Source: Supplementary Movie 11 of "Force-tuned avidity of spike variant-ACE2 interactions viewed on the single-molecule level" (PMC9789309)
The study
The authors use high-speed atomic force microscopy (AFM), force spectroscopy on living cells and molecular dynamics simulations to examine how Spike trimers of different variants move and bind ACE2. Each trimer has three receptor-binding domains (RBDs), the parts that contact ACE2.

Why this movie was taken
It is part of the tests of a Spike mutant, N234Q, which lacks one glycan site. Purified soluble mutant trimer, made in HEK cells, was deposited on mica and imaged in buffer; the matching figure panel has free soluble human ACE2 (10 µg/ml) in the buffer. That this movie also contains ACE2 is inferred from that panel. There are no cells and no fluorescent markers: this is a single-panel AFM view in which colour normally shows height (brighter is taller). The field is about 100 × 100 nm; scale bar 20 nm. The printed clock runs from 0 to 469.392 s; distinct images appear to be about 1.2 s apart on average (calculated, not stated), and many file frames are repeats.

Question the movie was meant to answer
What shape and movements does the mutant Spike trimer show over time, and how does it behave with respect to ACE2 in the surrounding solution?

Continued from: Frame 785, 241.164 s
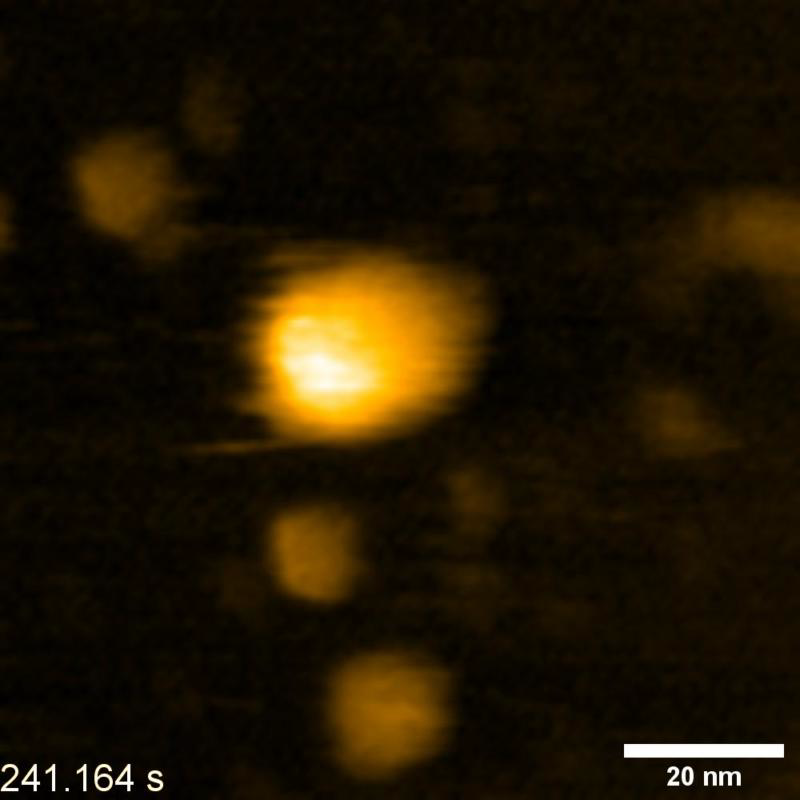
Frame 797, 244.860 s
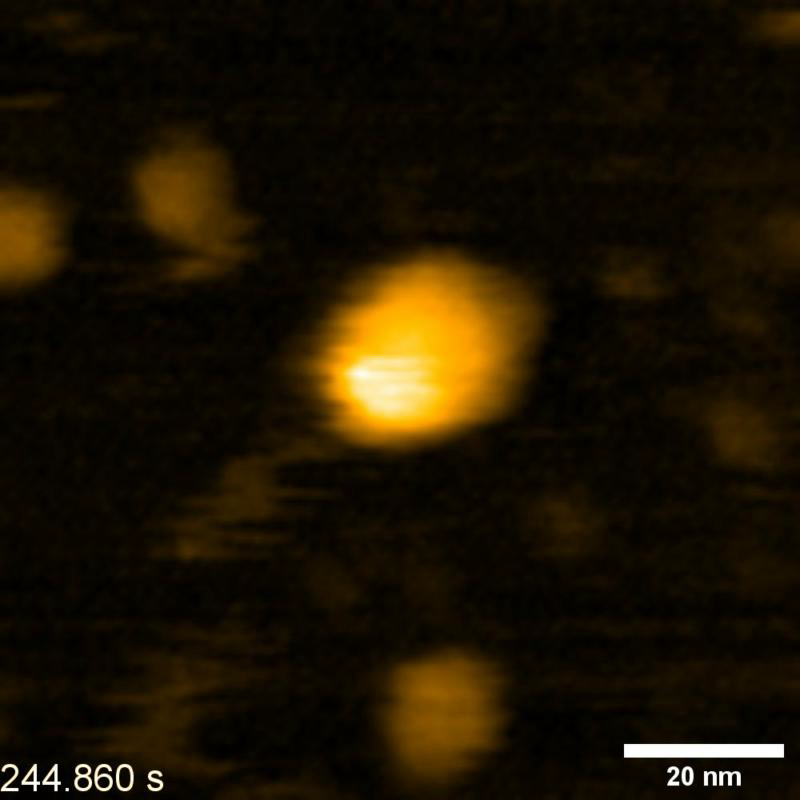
The N234Q trimer keeps its closed, tilted wedge, with the tallest part on the restless flank in every scan, so the shift back seen at 233–241 s has held. That summit still flickers: it is a ridge at 242 s, cut off sharply along one scan line at 243 s, whole at 244 s and striped at 244.9 s. The body and the separate particle stay largely intact, so an upper domain is probably jittering faster than a scan, perhaps nudged by the tip. No RBD visibly lifts away.

The roughly 11 nm particle near the trimer leaves within a second, between 241 and 242 s, without having attached. Faint streaks then lie farther off, perhaps the same molecule moving. At 244.9 s a low, ragged smear reaches the restless flank, while another lies clear of Spike. These are more likely mobile molecules, possibly ACE2, caught mid-slide than an extended part of Spike, though a flexible segment cannot be excluded. One scan of contact does not show binding.

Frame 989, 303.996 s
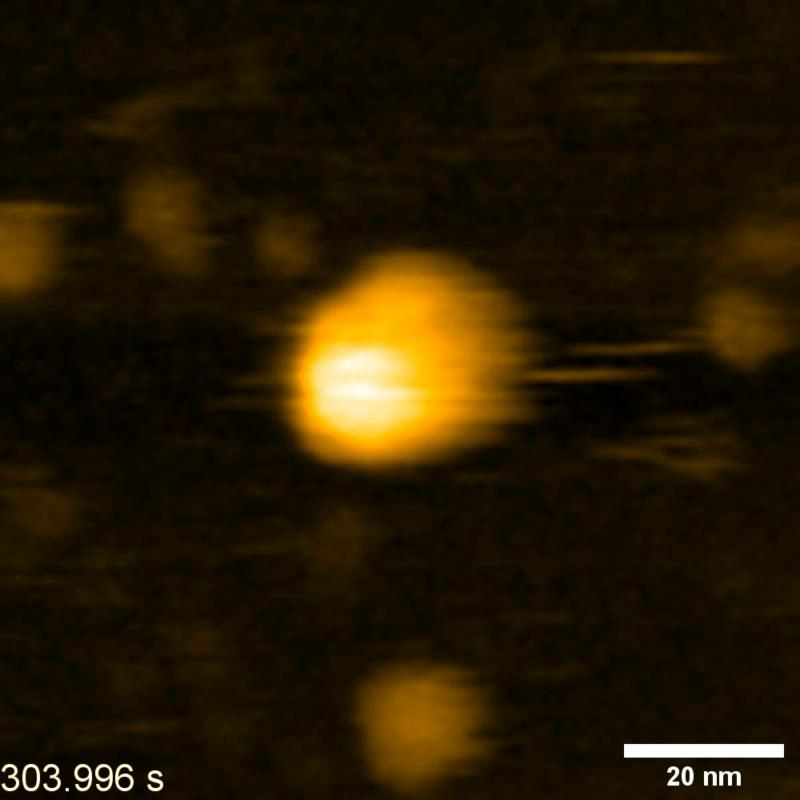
The N234Q trimer settles into a steadier tilted wedge, with a broad, full summit on the usual flank from 246 to 304 s. None of these scans shows the summit shrunk to a small patch, which earlier happened in about a third to a half of scans. The body may have found a better-seated pose on the mica, or its loose part may have become pinned or stopped being caught by the tip. No RBD visibly lifts away.

The low opposite side changes more. A faint shoulder at 255 s gives way to a frayed fringe that starts with a tracking disturbance at 260–261 s, when the trimer is smeared along the scan direction. The fringe is therefore probably the tip failing to follow the steep side of a tall particle, and not a domain coming loose.

Small molecules remain mobile. An oblong particle lies against the opposite side at 251 s and is a retreating streak a second later. At 269–270 s a ragged particle touches the trimer's base for two scans. A two-lobed particle about 18 nm long lies clear of the trimer at 274 s, perhaps two neighbouring ACE2 molecules. At 304 s streaks reach the frayed side, suggesting a passing molecule, and a small particle sits a few nanometres from the trimer. None stays attached.

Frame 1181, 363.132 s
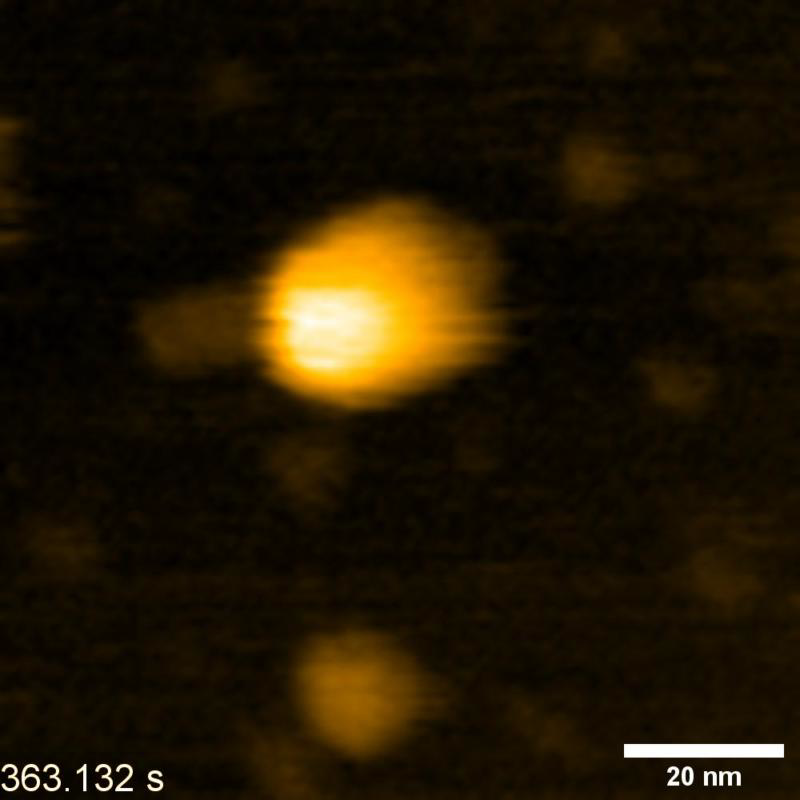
The N234Q trimer holds its tilted wedge for another minute, so the better-seated pose on mica persists. Its tall summit stays on the usual flank in every image, changing only a little between a broad patch and a ridge. No RBD visibly lifts away, although faster excursions could be missed.

The main change is a low, ACE2-sized particle that closes in on that tall flank. It appears about 7 nm away at 334 s, hovers about 2–5 nm off through most of 337–346 s, and first touches at about 348–353 s. After a brief gap of 3–4 nm at 354–355 s it abuts the trimer in every scan from 356 to 363 s. This is probably one molecule creeping along the mica, with contact forming, breaking and forming again. The trimer's summit does not visibly respond, and low-level contact cannot show RBD binding; whether it lasts is the test.

Other molecules move faster. A large smeared mass sweeps past at 337–339 s, reaches the trimer's base in one scan and is gone by 340 s, leaving the trimer and the approaching particle in place. A fainter particle on an adjacent side keeps nearly the same place throughout without touching Spike, so adsorption alone can hold a neighbour for a minute.

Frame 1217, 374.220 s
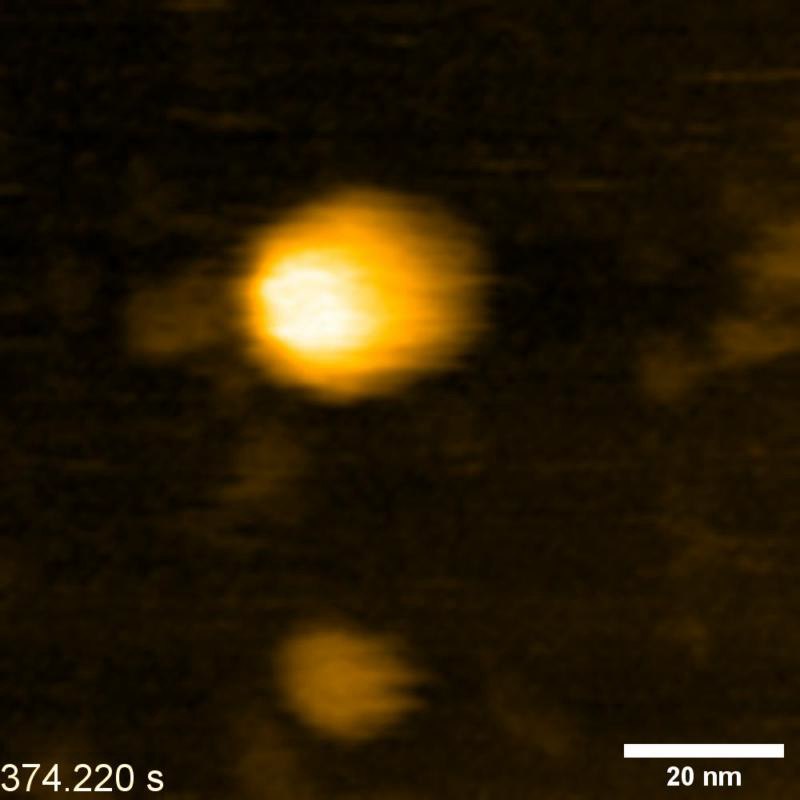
The ACE2-sized particle that reached the N234Q trimer's tall flank stays against it in every image for 11 s, outlasting the one-scan touches seen earlier. It keeps its place relative to the trimer as both drift together, though by 374 s it is fainter and its junction is less clear. A weak bond to Spike could hold it, but the unattached particle on the adjacent side also remains, only ragged and shifted by a few nanometres, so adsorption to mica still explains the contact.

The trimer stays a closed wedge. Its summit varies between a ridge and a fuller patch, and the latter gives it a rounder look at 372–374 s; this is within its usual small fluctuations, and no RBD visibly lifts away.

Other molecules exchange faster. A faint particle a few nanometres from the low side is clear at 365–369 s and gone by 370.5 s. Farther off, small particles rearrange, and streaks brush the tall flank at 372 s, probably from a molecule in passing.

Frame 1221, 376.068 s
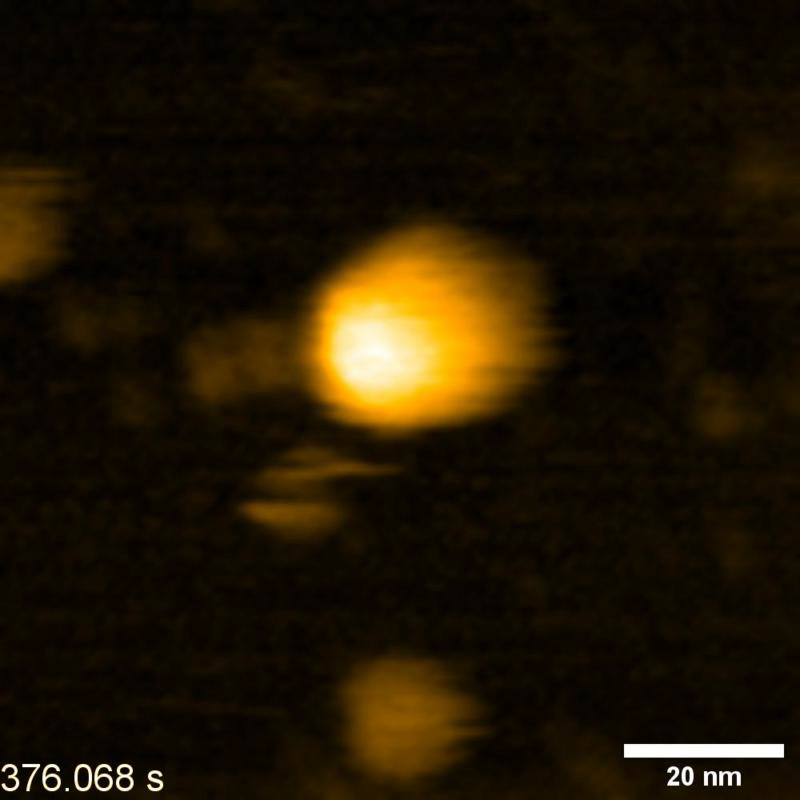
The ACE2-sized particle stays against the N234Q trimer's tall flank for two more seconds, through a fast drift that carries it, the trimer and the separate particle about 8–9 nm together. Its junction, unclear at 374 s, shows again as a low bridge reaching the trimer, so the fading was not departure. Because the unbound separate particle moves equally, moving together does not distinguish a bond to Spike from adsorption to mica.

The particle on the adjacent side is less firmly held. It is faint and diffuse through 375 s, then by 376 s becomes taller but broken into streaks, and lags the shared drift by about 4 nm. It is probably hopping or turning during the scan, or a second molecule has landed there. A thin streak points toward Spike, but a gap of about 2 nm remains.

The trimer returns from its rounder look to the wedge, its summit shrinking to a smaller patch on the usual flank, within its normal flexing or rocking. No RBD visibly lifts away.

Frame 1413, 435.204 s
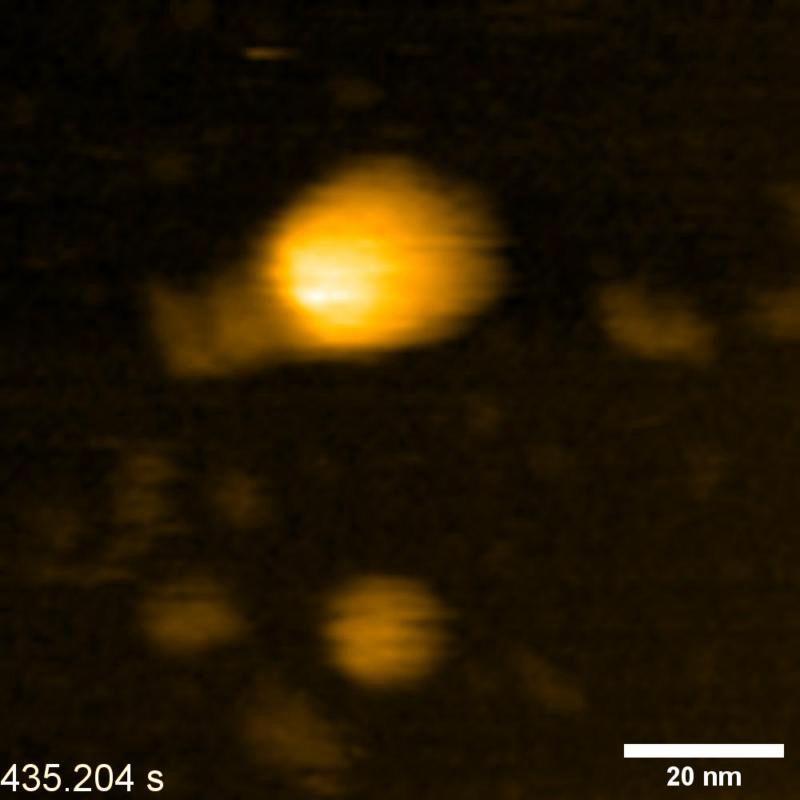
The ACE2-sized particle's long contact with the N234Q trimer proves reversible. Apart from brief, streaky scans it stays at the tall flank until about 417 s, roughly 60 s of contact in all, then loosens, and a gap of about 5 nm separates them from 421 to 426 s. At 427 s a second particle lands between the two within one scan, against the trimer's base, and the first lies just outside it. Together they make the two-lobed low mass, about 17 nm long, that still touches the base at 435 s. The contact is therefore renewed by a newcomer, and the first molecule stays behind it. Repeated visits to one flank suggest a weak attraction to Spike or a sticky patch of mica nearby; neither shows RBD binding.

Other molecules also stop there. One settles against the same side of the base at 395–401 s, another brushes the side around the corner at 405–409 s, and streaks touch the base at 410 s. All leave within several seconds, probably sliding on mica or knocked along by the tip.

The trimer remains a closed, tilted wedge. Its summit briefly forms two short ridges at 395 s, then merges again, and no RBD visibly lifts away whether a neighbour is touching or apart. The faint particle on the adjacent side keeps its place to at least 394 s without touching Spike, so mica can hold a neighbour as long as this flank does.

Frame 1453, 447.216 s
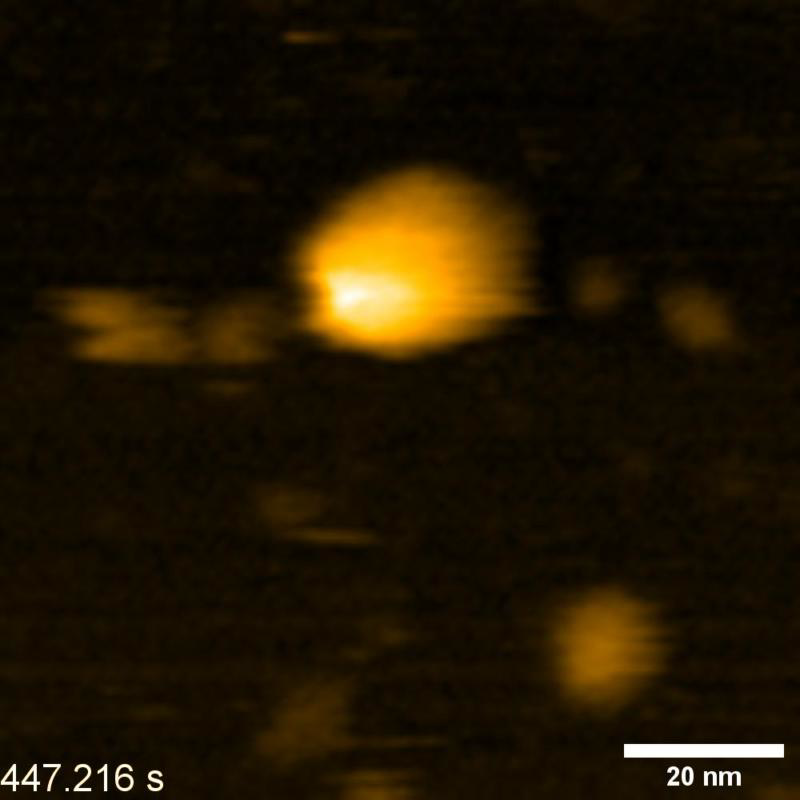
The low mass at the N234Q trimer's tall flank comes apart into at least two loosely held molecules, so it was not a stable complex. It grows a streaky extra lobe at 437 s, and a ragged particle appears beside its base at 441 s. By 443–445 s two ACE2-sized particles lie there, the inner with only a faint link to Spike and the outer clear of it. The outer may have peeled away or be the ragged particle relocated. At 447 s the outer is smeared sideways, probably moving during the scan, and the inner sits roughly 3–4 nm from the trimer. Weak attraction or crowding on mica fits better than firm RBD binding.

The long-lived separate particle is also only loosely adsorbed: caught in two pieces at 437 s, it hops about 17 nm and then drifts farther, while the trimer stays seated. It remains a useful height reference, but not a fixed positional one.

The trimer stays a closed wedge; its summit narrows at 447 s within the usual fluctuation, and no RBD visibly lifts away.

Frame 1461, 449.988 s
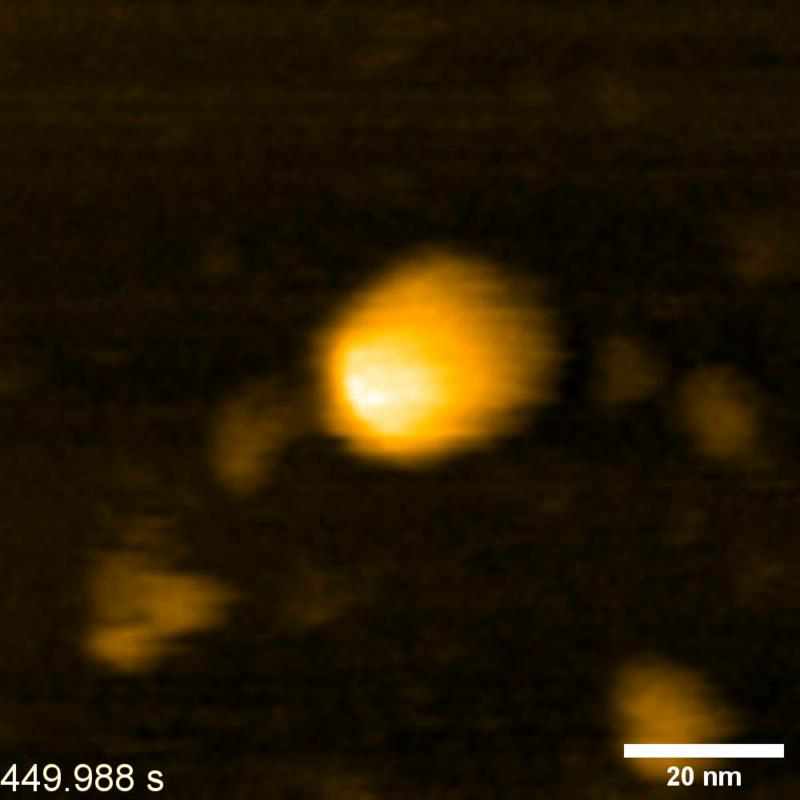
The N234Q trimer recovers a broad summit on its usual flank by 448 s and keeps it through 450 s, so the narrowing at 447 s was another brief flex or rock. Its body remains a closed wedge, and no RBD visibly lifts away.

The pair beside that flank has now separated. The outer molecule is gone within a second, while the inner one stays as an oblong, roughly 8 by 14 nm, pointing toward Spike across a gap of about 2–4 nm. It follows the trimer through about 12 nm of shared drift, but so do two unattached particles on the opposite side, so adsorption to mica still explains its position. Its tilt toward Spike could reflect weak attraction, not proven RBD binding.

Farther off, a particle appears at 448 s, is smeared at 449 s, and at 450 s a larger, ragged mass lies about 16 nm nearer the trimer. This could be a sliding molecule joined by another, perhaps the departed one, but their identities cannot be traced.

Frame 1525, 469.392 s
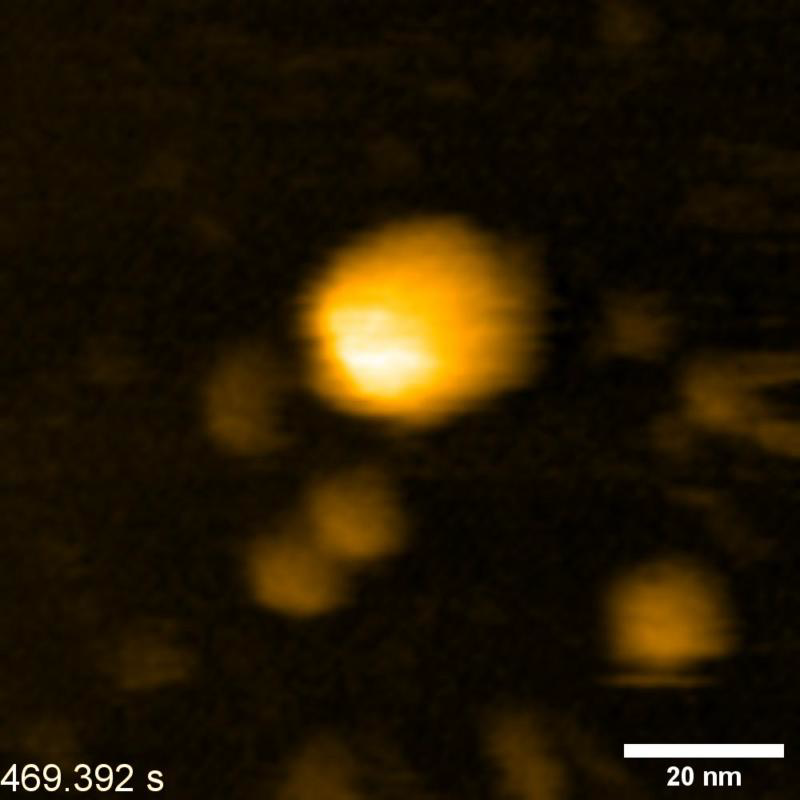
The N234Q trimer ends the recording as a closed wedge, with a broad summit on its usual flank in every image from 450 to 469 s. Only small flexing or rocking remains, and no RBD visibly lifts away.

Around it, the small molecules keep exchanging. The oblong neighbour stays beside the tall flank, but its tilt toward Spike is lost after about 456 s and a gap of about 3 nm remains, which weakens the case for attraction. The ragged mass becomes compact, frays again, and by 469 s resolves into two touching lobes, each about 11 nm, with the nearer about 5 nm from Spike. These could be two ACE2 molecules, or an ACE2 dimer, as known for some ACE2 constructs. The separate particle jumps about 15 nm by 466 s, with a small molecule against it, then moves partly back as that molecule disappears.

Over the whole movie, crowding produced contacts but no demonstrably stable complex. This fits mostly lowered RBDs but cannot prove that loss of the glycan caused it.

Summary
A Spike trimer binds ACE2 through RBDs that must hinge upward. Other work indicates that the N234 glycan helps prop a raised RBD [PMC7899456], so N234Q should favour closed trimers. Here one particle, most likely a single mutant trimer on mica, stays compact (about 25–30 nm, tip-broadened) for 469 s, and no RBD visibly lifts away. One flank is restless: between 96 and 175 s its summit often shrinks to a narrow, taller patch, mostly for one to four scans, while in many of these scans the body keeps its height. The trimer itself is distorted at 134 and 145–146 s. It then takes a fuller pose (151–224 s), returns to a tilted wedge by 233–241 s, and is steadier from about 246 s. Flexing, rocking and tip contact could all contribute.

Smaller particles, possibly ACE2, land, slide and leave around it. Most contacts last one or a few scans, but some last longer: a shoulder to about 40 s, a bump at 200–211 s, and a particle that abuts the trimer almost continuously from about 356 to 417 s. After a gap a second particle joins the first at 427 s, and the pair breaks into mobile molecules by 443–447 s.

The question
The movie answers this partly. Shape is the clearest part: the mutant is a closed-looking, lopsided body at 0, 108, 187, 374 and 469 s, and its movements are small, reversible changes at the summit and in tilt (97–112, 145 and 224–241 s). In another Spike movie of the same study (Supplementary Movie 1), several knobs stand clear of the centre and swing; nothing like that appears here. A later paper also reports that high-speed AFM found N234Q only closed [PMC13528683]. A small or fast opening could still be missed at 0.92 s per scan.

For ACE2, contacts occur (0–40, 200–211 and 356–417 s) but end, and at 469 s several neighbours lie close without attaching. That fits weak or absent binding; in binding assays a related mutant, N234A, lost about 40% of ACE2 binding but not all [PMC7899456]. It is not proof, because ACE2's presence is inferred, the particles are unlabelled, mica can hold neighbours in place, and a scanning tip can break even strong bonds [PMC7496922]. One trimer cannot assign this behaviour to the missing glycan.

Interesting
1. A small patch on one flank repeatedly stands taller, mostly for one to four scans (98–111, 117–128, 152–172 s), while the body often stays level. It could be an RBD or N-terminal domain flicking up, or the tip catching a loose part. Confidence is moderate that the change is real, low on its cause. Varying tip force and scan direction, and imaging a trimer locked closed by disulfides, would separate these.

2. The flickering largely subsides after about 246 s. The trimer may have reseated on the mica, its flexible part may be trapped, or the tip may have changed; a tracking disturbance at 260 s leaves a lasting fringe. Confidence is moderate for the quieting, low for the mechanism. Many trimers, tethered or on a softer support such as a lipid bilayer, would show whether it depends on the surface.

3. The same flank hosts a neighbour for about 40 s at the start and another for about 60 s later, and a newcomer lands there at 427 s; two touching lobes, each about 11 nm, lie nearby at 469 s. This could mean weak attraction outside the RBD tip, ACE2 pairing, or sticky mica. Confidence is low. Dwell times with and without ACE2, with monomeric versus dimeric ACE2, and with an RBD-blocking antibody would test it.

